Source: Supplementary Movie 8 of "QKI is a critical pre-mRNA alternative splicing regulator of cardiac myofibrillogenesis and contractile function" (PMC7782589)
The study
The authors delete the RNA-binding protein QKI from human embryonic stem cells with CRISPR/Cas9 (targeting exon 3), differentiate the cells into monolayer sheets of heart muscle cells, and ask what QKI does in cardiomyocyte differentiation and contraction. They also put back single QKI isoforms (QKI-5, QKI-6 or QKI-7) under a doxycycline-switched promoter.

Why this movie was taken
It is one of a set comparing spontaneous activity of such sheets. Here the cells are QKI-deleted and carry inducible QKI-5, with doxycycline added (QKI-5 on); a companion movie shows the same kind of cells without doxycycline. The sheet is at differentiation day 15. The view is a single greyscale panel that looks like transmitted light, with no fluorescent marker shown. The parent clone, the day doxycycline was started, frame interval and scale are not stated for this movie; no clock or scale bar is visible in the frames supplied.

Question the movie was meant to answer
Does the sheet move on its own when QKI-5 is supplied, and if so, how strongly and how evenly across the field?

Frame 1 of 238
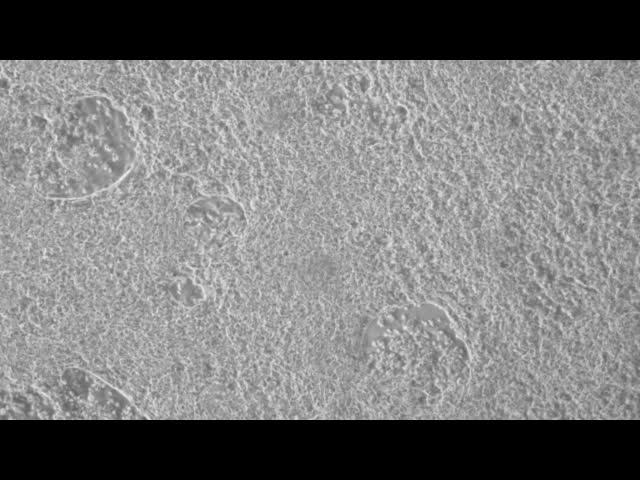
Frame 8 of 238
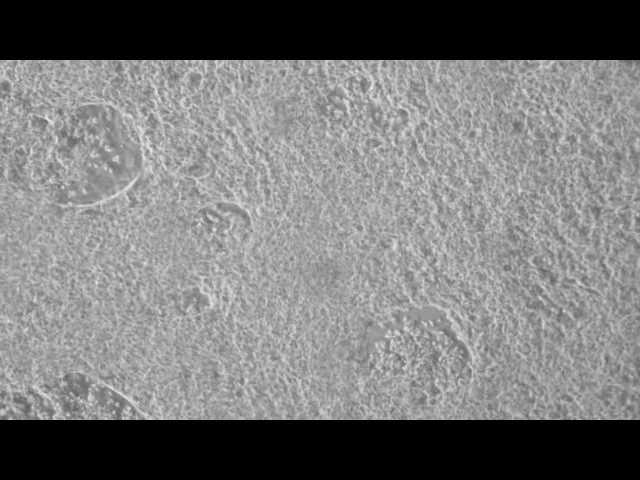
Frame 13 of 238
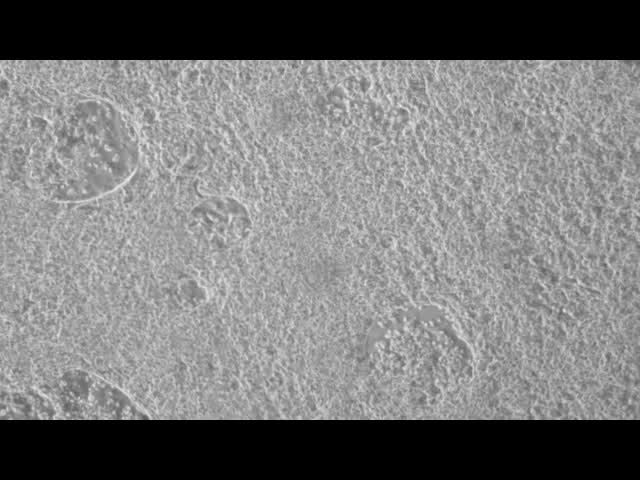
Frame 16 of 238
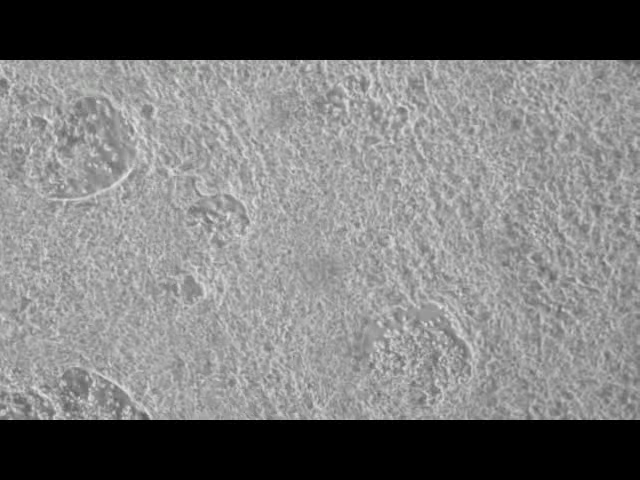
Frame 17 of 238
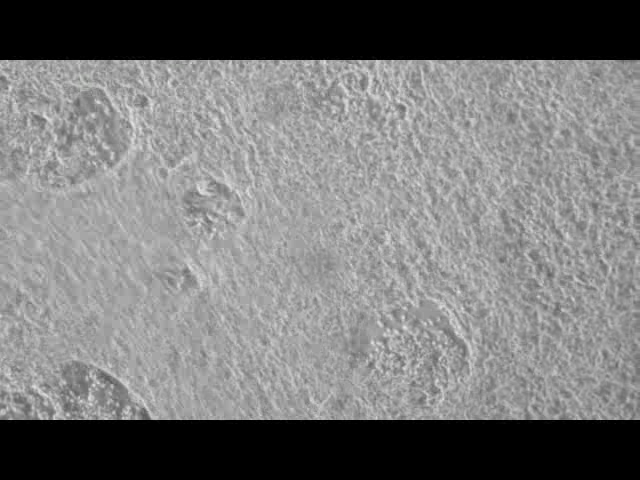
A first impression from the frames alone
Two mechanical events of opposite direction per cycle, almost half a cycle apart. Every cycle has a slow inward move toward the sheet's centre (peaks near 9, 34, 59, 85, 111, 136...) and a fast jump toward the upper-left corner (near 17, 42, 68, 93, 119, 145...). The jump peaks about 11-12 frames after the inward peak, and the next inward peak follows about 14 frames later. That near-halving raises a reading the background does not raise: the sheet may be excited twice per cycle, with alternate excitations dominated by different regions (alternating routes, 2:1 capture of a slower region, or mechanical alternans). The rival is one long contraction in which strong cells stretch weaker ones; it gains support because rest follows only the strong twitch. The notes also estimate different amplitude ratios in the two phases (the lower right moves a third to a half as far inward, about 60% in the strong phase), which suggests that different regions pull in each.

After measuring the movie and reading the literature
Heart-cell sheet is pulled both ways each beat
In all nine beats of this one QKI-5-rescued heart-cell sheet, the tissue drifts slowly one way and then snaps the opposite way about 11 frames later, most likely because a stronger region contracts late and re-stretches tissue that is still shortened, although the film cannot count electrical excitations.

The test that would settle this, counting action potentials or calcium transients per cycle, cannot be run on a transmitted-light film. What follows is mechanics from one sheet.

In nine of nine cycles the sheet drifts down-right by about 8.6 px, turns without pausing and snaps up-left by about 17.6 px; the strong peak follows the inward peak by 11-13 frames and the next inward peak comes 13-15 frames later. Each event repeats within 2%. The floor of the lower-right opening stays within 0.6 px, so the stage is not moving. The observation is confirmed, with one correction: only the lower right is relatively weak in the inward phase (0.31 of the left) and catches up in the strong one (0.67); the upper right does the reverse (0.66, then 0.45).

Does tissue contract twice? Local area, which whole-field translation does not affect, has two minima per cycle in part of the field: 48 of 118 blocks shorten by over 1.5% in both events, and 38 of these re-lengthen by half or more between. Four other movies lack this (0 of 19, 1 of 28, 0 of 28 and 0 of 28 windows, against 9 of 16 here). On the right, strain keeps its sign while displacement reverses, so passive recoil in one elastic mode is excluded and more than one region must pull.

That is not yet two excitations. In 48 of 48 blocks the first shortening decays more slowly than the second: 66% is left after five frames, against 4%. Thirty of 48 re-lengthen past half only during the jump, seven never do, and 11 do before it. The jump seems to stretch tissue that is still shortened. A true rest follows only the strong event. I put one long, unevenly timed contraction at about 70%, double excitation with 2:1 capture at about 15%, and remote late activation at about 13%.

Measurements against my reading: those 11 of 48 blocks; the upper far right and centre, which reach rest area between events; a lag near half a cycle; and the absence of two area minima in other sheets, so the pattern is not routine here. A weak, separately excited beat that relaxes slowly would also fit the decay.

One sheet cannot tie the pattern to QKI-5. The source's Figs 2 and 8, Supplementary Fig. 11 and the passages read in its text, supplement and review file show no motion trace of the rescue sheet. Multiphasic contraction under uniform action potentials on rigid substrates, with a neighbour-stretch model, is already published (PMC9299844). What is left as new is the scale: a coherent whole-field reversal in every beat.

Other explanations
1. Two excitations per cycle, a strong upper-left region captured every second time (2:1): about 15%. For: 38 of 118 blocks shorten, re-lengthen and shorten again; half-rise times run left to right in both events (about 11.5 to 13.5, and 23 to 24.8). Against: 48 of 48 blocks decay slowly after event 1; only 11 of 48 half-recover before the jump; unequal intervals; half-cycle would be about 13 frames while other sheets cycle at 25-65 (frame rates unknown, so weak).
2. One wave or detour activating remote regions once each, far apart in time: about 13%. For: fixed lag, two strong modes. Against: remote pull alone does not predict shortening inside the view in both events. Needs a wider field; untested.
3. Passive recoil or overshoot: under 2%. The inward move starts after a flat rest, and on the right the strain has the same sign in both events while displacement reverses.
4. Stage, focus or codec artefact: under 1%. Opening floor still. Lower match quality at the jump affects left strain only.
5. Beat-to-beat alternans at the whole-cycle scale: not seen, CV about 2% over nine cycles. Alternans within a cycle is rival 1.

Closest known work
Nearest: PMC9299844 (opened passages). hiPSC-CM monolayers on glass or plastic show multiphasic contraction despite identical action potentials in the same areas, lost on hydrogel or detachment; in the model high-calcium cells shorten and stretch neighbours, then are stretched back within one contraction. Same: several mechanical phases per cycle and stretch of weaker by stronger tissue; probably rigid plates here. Left as new: a coherent, whole-field reversal in every beat with a lag of nearly half a cycle, in a QKI-5-rescued hESC sheet; there, adjacent 100 um squares differed. No voltage is recorded here.
PMC7511828 (opened passages): excitation runs one way while contraction starts at multiple sites and relaxation at the sheet's centre. Same: motion order need not follow excitation. Differs: no opposite double move in the passages read.
PMC4452796 (opened passages): re-entry in rat monolayers on glass; a lead for rivals 1 and 2 only.
PMC11666346 (abstract only): isoproterenol-induced alternans in hiPSC-CMs.

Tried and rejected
- Displacement sign as evidence of two contractions: rejected, remote pull gives the same; local area measured instead.
- Area minima alone as evidence of two excitations: rejected after a check, since most re-lengthening happens during the jump.
- Alternans between cycles: none (CV about 2%).
- Left-to-right timing as a conduction path: not secure, local shortening and remote pull are mixed.
- My earlier statement that whole cycles of other movies support one excitation: kept as weak only, since they span 25-65 frames and frame rates are unknown.
- First tracking of Movie 1 failed (median correlation 0.29); frame-to-frame gave 0.90, relative motion only.
- Lobe ratio of Movie 4 not trusted (no clear rest).
- Strain at grid edges and across openings ignored.
- Frames to seconds: not possible.

